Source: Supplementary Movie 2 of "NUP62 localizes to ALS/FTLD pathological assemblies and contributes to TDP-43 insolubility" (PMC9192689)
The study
The authors ask how NUP62, normally part of the nuclear pore, relates to TDP-43, a mainly nuclear protein that forms cytoplasmic inclusions in ALS/FTLD. They use patient tissue, neurons, mice, flies and cultured cells.

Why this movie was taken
It is one of a pair following tagged NUP62 over hours in cells that also make tagged TDP-43. Human HEK293 cells were co-transfected with mRuby-NUP62 (red) and wild-type eGFP-TDP-43 (green); overlap of the two appears yellow. Live confocal imaging, 40x objective, at 37 °C and 5% CO2, with a frame about every 5 min over a 15 h session. The session began some hours after transfection (the methods and main text say 6 h, the figure legend 3 h). Single merged panel; the printed clock (h:min:s) runs from about 5:06 to 14:52. Scale bar 4 µm.

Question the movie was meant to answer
Where are the NUP62 and TDP-43 signals in the cell, and how do their distribution, shape and size behave over the hours of imaging?

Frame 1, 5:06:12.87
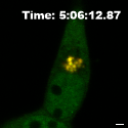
NUP62 normally sits in the central channel of the nuclear pore, where its flexible FG-repeat region forms weak, multivalent contacts that help make the transport barrier. TDP-43 is an RNA-binding protein that shuttles through those pores but is mostly nuclear at steady state, and its disordered C-terminal domain can also condense. By overexpressing both in HEK293 cells, the experiment asks whether they meet outside the pore and whether such assemblies stay dynamic, grow or harden.

In this cell they already share a cytoplasmic assembly. The nucleus fills the lower half of the cell, recognisable by two dark, round nucleoli that exclude TDP-43. Just outside it, mRuby-NUP62 and TDP-43 overlap in a lobed cluster about 10 µm across, built from partly merged granules. The proportions vary: some edges are richer in NUP62, so mixing is uneven. No NUP62 rim is visible at the nuclear envelope, so most detectable tagged NUP62 lies off the pores, although a faint rim could be lost beside so bright a cluster. Much TDP-43 remains diffuse, only slightly stronger in the nucleus than in the cytoplasm, probably reflecting overexpression, impaired import or both. The neighbouring cell has TDP-43 but no visible NUP62 cluster. One frame cannot tell liquid from solid.

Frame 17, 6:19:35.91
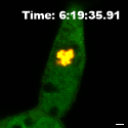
The shared assembly is gaining protein, mostly by filling in and partly by spreading. Through about 5:29 it remained an open cluster of granules. By 5:56 mRuby-NUP62 and TDP-43 had filled most of the gaps, and now they form a few thick, joined lobes. Its longest span has risen only from about 10 to 11 µm while the area it covers has grown by roughly a third, so it is becoming denser and modestly larger; near-saturated signal hides any remaining internal structure, and brightening itself makes the edge look somewhat wider.

Diffuse TDP-43 has not been drained to supply this. It is somewhat brighter, especially in the cytoplasm, which now nearly matches the nucleus, so the slight nuclear excess noted earlier is almost gone. Continued synthesis is probably feeding both pools, while poorer import or cytoplasmic retention could explain the shift.

The lobes rearrange but have not relaxed into a sphere in over an hour. Low-viscosity liquid droplets of this size usually round up within minutes, so the material is probably viscous or gel-like, or its granules adhere without fully fusing.

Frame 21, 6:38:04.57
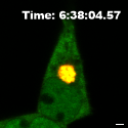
The shared assembly is closing its clefts and rounding up, so its material can still flow or rearrange. mRuby-NUP62 and TDP-43 kept their three-lobed form until about 6:29; the gaps between lobes then filled within ten minutes, leaving a compact, bumpy body about 9 µm in average width. Surface tension pulling adhering granules together, added protein, or both could do this. The cell reshaped at the same time, so rotation or a different optical slice may contribute, although the stepwise filling favours real consolidation. My earlier gel-like reading should lean toward slow, viscous material rather than a set solid. Fusion remains incomplete: the edge is knobbly and small pockets with relatively less TDP-43 persist inside.

The cell broadens at its base as its tip narrows, and the nucleus and assembly shift baseward together, probably carried by this reshaping. Diffuse TDP-43 in the cytoplasm has now drawn level with the nucleus on average and is visibly stronger in the basal flank beside it. That slow shift fits continued synthesis with limited import or with cytoplasmic retention, without separating them.

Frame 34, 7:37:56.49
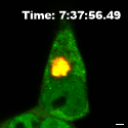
The shared assembly stays granular and deformable and does not settle into a drop. The compact body reopened between about 6:47 and 7:05, with deep clefts between lobes of mRuby-NUP62 and TDP-43, then closed again by 7:38 at an average width of about 9.7 µm, slightly more than the 9 µm an hour ago. I gave surface tension too much weight earlier: compaction that reverses fits lobes shifting or turning through the optical slice better than steady fusion. The nucleus also rotates, its nucleoli swinging round until one fades from the plane, so cell movement probably turns or deforms the cluster. Some outer lobes still hold relatively more NUP62, so the two proteins have not mixed evenly.

Cytoplasmic TDP-43 becomes brighter and grainier, now about a sixth above the nucleus, and from about 7:05 a few small puncta appear without detectable NUP62, possibly new condensates or TDP-43 on other structures. The neighbouring cell sorts its TDP-43 the other way: its nuclei pull further ahead of its cytoplasm, from about 1.3-fold to 1.8-fold, and it has no cluster. Faint diffuse NUP62 rises in both cytoplasms, more in the neighbour. The contrast links redistribution to the assembly, but does not establish cause.

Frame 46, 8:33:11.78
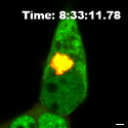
The shared assembly has probably enlarged a little, while its bumpy outline shows that it still does not behave like a freely relaxing drop. Its average width rises from about 9.7 to 10.5 µm between 7:38 and 7:52 and then holds; its TDP-43-rich part widens at the same time, from about 8.3 to 9.2 µm. Added protein, flattening or a wider optical slice could each explain the step. From 8:24 a lobe works outward on the nuclear side and now hangs by a narrow neck, so the body still deforms. NUP62-richer edges persist, so incomplete mixing has lasted for hours.

Cytoplasmic TDP-43 brightens further, to about 1.4 times the nucleus. In the neighbour nuclear TDP-43 brightens while its cytoplasm does not, which fits continued synthesis but excess retained in a different compartment. The small TDP-43 puncta come and go rather than accumulate, weakening my suggestion of new condensates. Diffuse NUP62 keeps rising in both cytoplasms.

A small NUP62-rich spot appears between 8:10 and 8:19 at the nuclear edge, beside a nucleolus and facing the assembly, then fades as the nucleus turns. It could be a fragment of the assembly or a deposit on the envelope.

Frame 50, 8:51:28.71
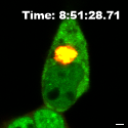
The shared assembly keeps its size while its lobes shift or turn through the optical slice, so this interval shows rearrangement without clear growth. The lobe hanging on the nuclear side is gone within five minutes, partly returns at 8:42, and the body is cross-shaped at 8:46 before looking compact again. That reversal means I read too much into the neck as a lobe working outward. Width stays near 11 to 11.5 µm, so the earlier step in size has held. NUP62-richer edges still surround the core.

The nucleus turns, most quickly between 8:42 and 8:46, carrying its nucleoli round toward the cell base and bringing a faint third dark body into view. The assembly stays on the tip side instead of orbiting with it, so it is probably not fixed to one patch of nuclear envelope; cytoskeleton or crowding may hold it there. The nucleus also narrows toward the base, and TDP-43-rich cytoplasm fills the space alongside. Nuclear TDP-43 remains low.

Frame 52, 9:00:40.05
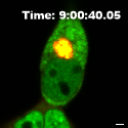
The shared assembly turns as one piece while holding its internal pattern, so its material flows little over minutes. By 8:56 its long axis, previously across the cell, lies nearly along it. Then the outline, a small NUP62-richer pocket and a nub facing the nucleus all persist to 9:00. A low-viscosity droplet would probably erase such features; adhering granules or a viscous gel would keep them. The long axis stays near 11 µm, but the assembly now measures only about 9.5 to 10 µm across the cell, so my earlier widths depended partly on orientation and are weak evidence for growth.

The nucleus turns the opposite way, carrying all three nucleoli round together, mostly before 8:56. This strengthens the case that the assembly is not fixed to the envelope. Both shift about 3 µm tipward as the cell reshapes, and the cytoplasm beside the nucleus thins to a narrow rim, so cell-wide forces probably move them. TDP-43 remains cytoplasm-rich.

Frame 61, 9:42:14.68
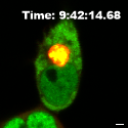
The shared assembly ends this interval rounder, about 11 µm across, but its inside stays patchy, so rounding has not brought full mixing. Its strongly mixed core shrinks and dims at 9:05 and again at 9:28, when the nucleoli also change abruptly, and recovers soon after; a shallower slice explains that better than loss of protein. Because earlier compaction reversed, the smooth outline at 9:42 is only tentative evidence for slow fusion. A NUP62-richer rim encloses the mixed core, which could mean NUP62 adds at the surface, TDP-43 concentrates inside, or the slice passes near the edge.

A small NUP62-rich spot returns at 9:10 to 9:19 and at 9:28. It lies inside the nuclear outline beside a small nucleolus, and is carried with it toward the assembly as the nucleus turns, so it belongs to the nucleus rather than to the assembly. An envelope invagination is one candidate, since in other cells these can reach nucleoli (PMC9243388); a nuclear condensate would look the same.

The assembly still stays tipward as the nucleus turns. The flank beside it becomes ragged and dim after 9:33, probably through local retraction. The cytoplasmic excess of TDP-43 narrows to about 1.1-fold.

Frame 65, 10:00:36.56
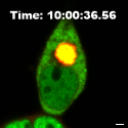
The shared assembly shows its mixed core fully again while still changing shape, so this looks more like a return to a deeper slice than new blending. At 9:42 a broad NUP62-richer band surrounded the core; by 9:46 strong TDP-43 overlap reaches almost to the edge, leaving only a thin rim through 10:00. The TDP-43-rich part is then about 9.3 to 9.7 µm wide, close to the 9.2 µm it measured at 8:33, before the shallower views. The thin rim persists, so NUP62 still predominates at the surface, and near-saturated signal hides the proportions inside.

Points and notches appear at 9:46 to 9:51, one point pressing close to the nucleus, then fill by 10:00. Size stays near 11 µm, so this is rearrangement or turning without clear growth. Repeated return to a compact shape fits slow, viscous relaxation, but the bumpy edge still argues against a free-flowing drop.

The assembly shifts about 1.5 µm toward the opposite flank as the ragged side smooths and refills, so that retraction was temporary. The nucleus keeps turning, bringing a second nucleolus into view, and stays slightly poorer in TDP-43 than the cytoplasm.

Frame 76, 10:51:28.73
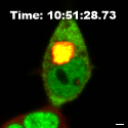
The shared assembly keeps its size but not an even composition, so it is still deforming without becoming a well-mixed drop. It looks compact at 10:19, then at 10:28 shows broad NUP62-richer patches and clefts around a mixed core. The nucleoli nearly vanish at that moment, so part of this is a different slice, but NUP62-richer edges remain when they return. At about 11 to 12 µm, with corners and a serrated mixed core, the assembly still fits adhering granules or a viscous gel.

The balance of diffuse TDP-43 reverses. Nuclear TDP-43 has climbed steadily while the cytoplasm stopped rising and dims, so from about 10:37 the nucleus equals and then slightly exceeds it. Import therefore continues beside a full-sized assembly. Diffuse NUP62 is now plain in this cytoplasm, roughly tenfold above the first frame, and at least as strong in the neighbour, which keeps TDP-43 nuclear.

After 10:42 the cell base retracts as the neighbour advances, and the nucleus wraps partly beside the assembly as if crowded against a stiff body. At 10:51 the small NUP62-rich spot is back beside a nucleolus, inside the nuclear outline and well away from the assembly.

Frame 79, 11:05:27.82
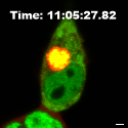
The shared assembly rounds up again without clear growth or even mixing. Its corners soften by 10:56 into a shape tapered toward the nucleus, and by 11:05 it is nearly round, about 12 µm across, with a shallow cleft and a small spur toward the near flank. The NUP62-richer edge persists throughout, so this again fits slow deformation or turning of a viscous, lobed body.

The nucleus turns or tilts abruptly between 10:56 and 11:00, changing the nucleoli in view; its edge still follows the assembly's contour. The NUP62-rich spot is still at its nucleolus at 10:56 and is lost as the nucleus turns, so it probably left the plane rather than dissolved, as it did after 9:28.

The cell base re-expands about 3 µm against the neighbour, reversing its retraction, and the nucleus shifts baseward with it. Cytoplasmic TDP-43 becomes patchier and dimmer beside and tipward of the assembly, probably where organelles or vacuoles exclude it. The nucleus keeps brightening and now holds about 1.2 times as much TDP-43 as the cytoplasm, so the earlier cytoplasmic excess was a phase rather than a lasting loss from the nucleus.

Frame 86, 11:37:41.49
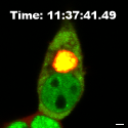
The shared assembly keeps deforming reversibly, and its size is broadly stable. mRuby-NUP62 and TDP-43 keep a nearly round, notched outline to 11:14, then lobes and NUP62-richer pockets open by 11:23. A wedge with a broad NUP62-richer band on its tip side follows at 11:33, and within five minutes the outline is smooth again, about 11 by 12 µm. Such fast swings fit turning or tilting of an unevenly mixed body better than repeated mixing and demixing, so the present smoothness is weak evidence for fusion. The TDP-43-rich part reaches about 9.9 µm at 11:14 to 11:23, wider than at 8:33, so some growth over these hours is real.

The nucleus flattens against the assembly at 11:14, then turns between 11:14 and 11:23. As the cell base moves about 3.5 µm baseward, the nucleus follows and rounds up while the assembly shifts to mid-cell. The nuclear edge therefore recovers when crowding eases, so its moulding was elastic.

TDP-43 is now about a quarter stronger in the nucleus than in the cytoplasm, extending the reversal that began near 10:37. A few tiny nuclear TDP-43 foci lack detectable NUP62; whether they last is unclear.

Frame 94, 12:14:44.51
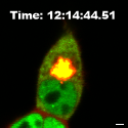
The shared assembly loses its rounded outline and then holds an angular one, which argues against steady liquid rounding. mRuby-NUP62 and TDP-43 stay nearly round until 11:51. By 11:56 the body has corners and clefts, and it keeps a changing but pointed shape through 12:14. Turning could expose these points, but surface tension is clearly too weak to erase them in about 20 minutes. It now spans about 12 by 13 µm between points, while its TDP-43-rich part is slightly smaller than at 11:20, so growth remains uncertain. A NUP62-richer edge still surrounds the mixed core.

As the cell tip shortens, the assembly moves about 3.5 µm baseward and presses a shallow dent into the nucleus, which is flattened again, while the nucleoli keep changing position. The small NUP62-rich spot appears in this dent, between the assembly and a nucleolus. It has now returned beside a nucleolus several times since 8:10, so a lasting, nucleus-attached structure that turns in and out of the plane is more likely than a fresh fragment; here it opens toward the cytoplasm, which favours an envelope infolding.

Tiny nuclear TDP-43 foci recur, often beside the large nucleolus, but cannot be tracked individually.

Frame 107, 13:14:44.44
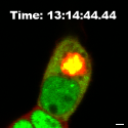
The shared assembly keeps its pointed, serrated outline for most of this hour, showing that its material relaxes very slowly or has set. Corners of mRuby-NUP62 and TDP-43 persist from 12:14 to 13:05 while the nucleus turns repeatedly beside them. By 13:14 the body looks blunter and a broad NUP62-richer band faces the near flank, which turning could explain. Across the hour, though, the NUP62 outline widens slightly, to about 13 µm on average, while the TDP-43-rich core narrows from about 9.3 to 8.7 µm. NUP62 therefore seems to spread at the edge without matching TDP-43, although brightening and saturation exaggerate the outline.

The assembly presses against the nucleus at 12:24, then separates, and the dent rounds out by 12:56, again an elastic recovery. The small NUP62-rich spot is out of view by 12:19 but returns at the nuclear edge at 12:42 and 12:52, beside a small nucleolus, so it had not merged with the assembly. After 13:10 the cell tip blunts and the assembly shifts about 6 µm toward the flank, probably carried by the reshaping.

Diffuse TDP-43 is now about 1.4 times stronger in the nucleus, and one nuclear focus is brighter than earlier ones, without detectable NUP62.

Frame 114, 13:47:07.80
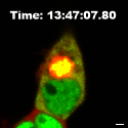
The shared assembly now looks like a patchy mixed core inside a shell where NUP62 predominates, and it holds that organisation as the cell reshapes. Every view since 13:14 shows the serrated core and a NUP62-richer edge, in which TDP-43 is no stronger than in the cytoplasm around it. A shallower slice alone cannot explain so constant a shell; saturated signal could still exaggerate it. From 13:33 a tiny NUP62-richer pocket recurs inside the core. Such persistent detail fits slow material or adhering granules. A corner appears on the nuclear side at 13:42 and is gone at 13:47, while the TDP-43-rich core stays near 8.7 µm, so there is no clear further growth.

The assembly moves about 5 µm back across the cell as the tip sharpens, reversing its earlier shift, and the turning nucleus flattens beside it again. The bright nuclear TDP-43 focus is lost at 13:19, but bright foci are back on the same side at 13:28, so leaving the plane is more likely than dissolution.

Diffuse NUP62 accompanies TDP-43 in this cytoplasm and stays out of the nucleus, where TDP-43 is now clearly higher than outside. The neighbour, with stronger diffuse cytoplasmic NUP62, keeps its TDP-43 almost wholly nuclear.

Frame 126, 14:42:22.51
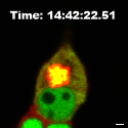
The shared assembly behaves as a slow, cohesive body: it changes outline without breaking up, growing or becoming a smooth drop. The serrated core, where mRuby-NUP62 and TDP-43 overlap strongly, keeps its NUP62-richer edge throughout. It tapers toward the nucleus at 14:33 and is angular with small internal pockets at 14:42. Its TDP-43-rich part stays near 9 µm, narrower than at about 11:20, so growth has not continued since then. Adhering granules or a viscous gel remain likely, but shape alone cannot show whether molecules exchange inside.

The nucleus dents facing the assembly at 14:14, then rounds out again as it keeps turning. Between 14:33 and 14:42 the cell tip shortens about 4 µm, the cell broadens, and the assembly is carried baseward. The small NUP62-rich spot is seen again at 14:19 and at 14:28 to 14:33, now on the flank side of the nucleus beside a nucleolus and away from the assembly, which ties it to the nucleus.

Nuclear TDP-43 foci without detectable NUP62 are brightest at 14:33, then vanish as different nucleoli enter the plane, so a changed slice is as likely as dissolution. Diffuse TDP-43 is now nearly twice as strong in the nucleus as in the cytoplasm, still far less polarised than in the neighbour.

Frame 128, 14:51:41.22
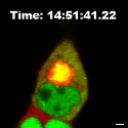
The shared assembly ends the session as a single, patchy body about 12 to 13 µm across. Between 14:42 and 14:51 its mixed core becomes more granular and its NUP62-richer shell looks broader, while a corner smooths by 14:47 and a different point then faces the tip. Turning could explain this, but nearly ten hours without full mixing or lasting rounding favour very slow or partly set material. Molecular exchange cannot be read from this recording.

The small NUP62-rich spot is back beside a nucleolus at 14:47, and at 14:51 a spot sits in an envelope notch against the assembly. It has recurred beside a nucleolus since 8:10, sometimes wholly inside the nuclear outline and sometimes at its edge. An infolding or envelope-attached deposit fits that better than a free cytoplasmic fragment.

The nucleus becomes lobed as the tip extends again, so reshaping and contact probably both deform it. An elongated nuclear TDP-43 focus lacks detectable NUP62. Diffuse TDP-43 is about 1.7 times higher in the nucleus than in the cytoplasm, the opposite of its balance near 9:00, though the neighbour's nuclei remain much brighter. Nuclear TDP-43 has risen throughout, so the assembly has slowed or offset accumulation there without stopping it, if it acts at all.

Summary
NUP62 normally helps build the nuclear pore barrier, and TDP-43 is an RNA-binding protein that is mostly nuclear. Here, overexpressed versions of both share one assembly beside the nucleus from the first frame (5:06). It starts as an open granule cluster about 10 µm across. By 6:20 protein has filled most of its gaps. Its TDP-43-rich part then widens from about 8 µm near 7:00 to 10 µm near 11:15 and shrinks to about 9 µm by the end, while the NUP62 outline reaches 12 to 13 µm. A NUP62-richer shell, visible before 10:00, broadens. The body repeatedly rounds, notches and sharpens (rounder near 10:00 and 11:05, angular at 12:14) but never becomes a lasting smooth drop; turning and slice changes cause some of this. Diffuse TDP-43 moves from a slight nuclear excess to cytoplasm-rich (about 7:00 to 10:00, up to 1.4-fold), crosses back near 10:37 and ends about 1.7-fold nuclear. Nuclear TDP-43 rises throughout. The cell shortens, and its nucleus turns, dents and ends lobed.

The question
The movie answers this partly. On location it is clear: NUP62 and TDP-43 overlap in one cytoplasmic, perinuclear assembly in every frame, diffuse NUP62 is cytoplasmic, and no NUP62 rim marks the nuclear envelope. Shape is also fairly clear: early consolidation, then an irregular body that deforms without breaking up and can turn rigidly (about 60 degrees between 8:51 and 8:56). Size is less certain: growth to about 11:15 shows in both proteins, but later widening is NUP62 only and display saturation exaggerates it. In the companion movie, NUP62 condensates without TDP-43 are smaller and often round, and they come and go while TDP-43 stays nuclear. In the companion photobleaching movies, TDP-43 in a shared condensate recovers by less than a tenth in two minutes, against about two thirds in the nucleus. Together these favour slow or set material here, but this cell was not bleached, and the movie begins after assembly, so it cannot show which protein recruits the other. Independent work also finds co-aggregation of TDP-43 with NUP62, depending on TDP-43's prion-like C-terminal region (PMC9733332).

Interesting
1. Diffuse cytoplasmic NUP62 rises steadily from the first hour, about twentyfold by 14:51, while the TDP-43-rich core stops growing near 11:15 and cytoplasmic TDP-43 falls. NUP62 may outpace the assembly's capacity, or TDP-43 may become limiting. Moderate confidence; saturation hides the core's proportions. Unsaturated separate channels, z-stacks and FRAP of core and shell would test it.

2. The neighbour also starts with TDP-43 only about 1.5-fold nuclear, then clears its cytoplasm although its diffuse NUP62 is as high or higher. The cell with the assembly lags by hours. Assembled NUP62 may delay TDP-43 sorting, or expression may differ. Low confidence: the companion photobleached cell has a shared condensate yet strongly nuclear TDP-43. Many expression-matched cells with an import reporter would separate these.

3. A small NUP62-rich spot recurs beside a nucleolus from 8:10 to 14:51, inside the nuclear outline (9:10, 10:51) or in an envelope notch (12:14, 14:51). Moderate confidence that it is one nucleus-attached structure, perhaps an infolding; lamin and pore markers with fast z-stacks, then correlative electron microscopy, would resolve it.

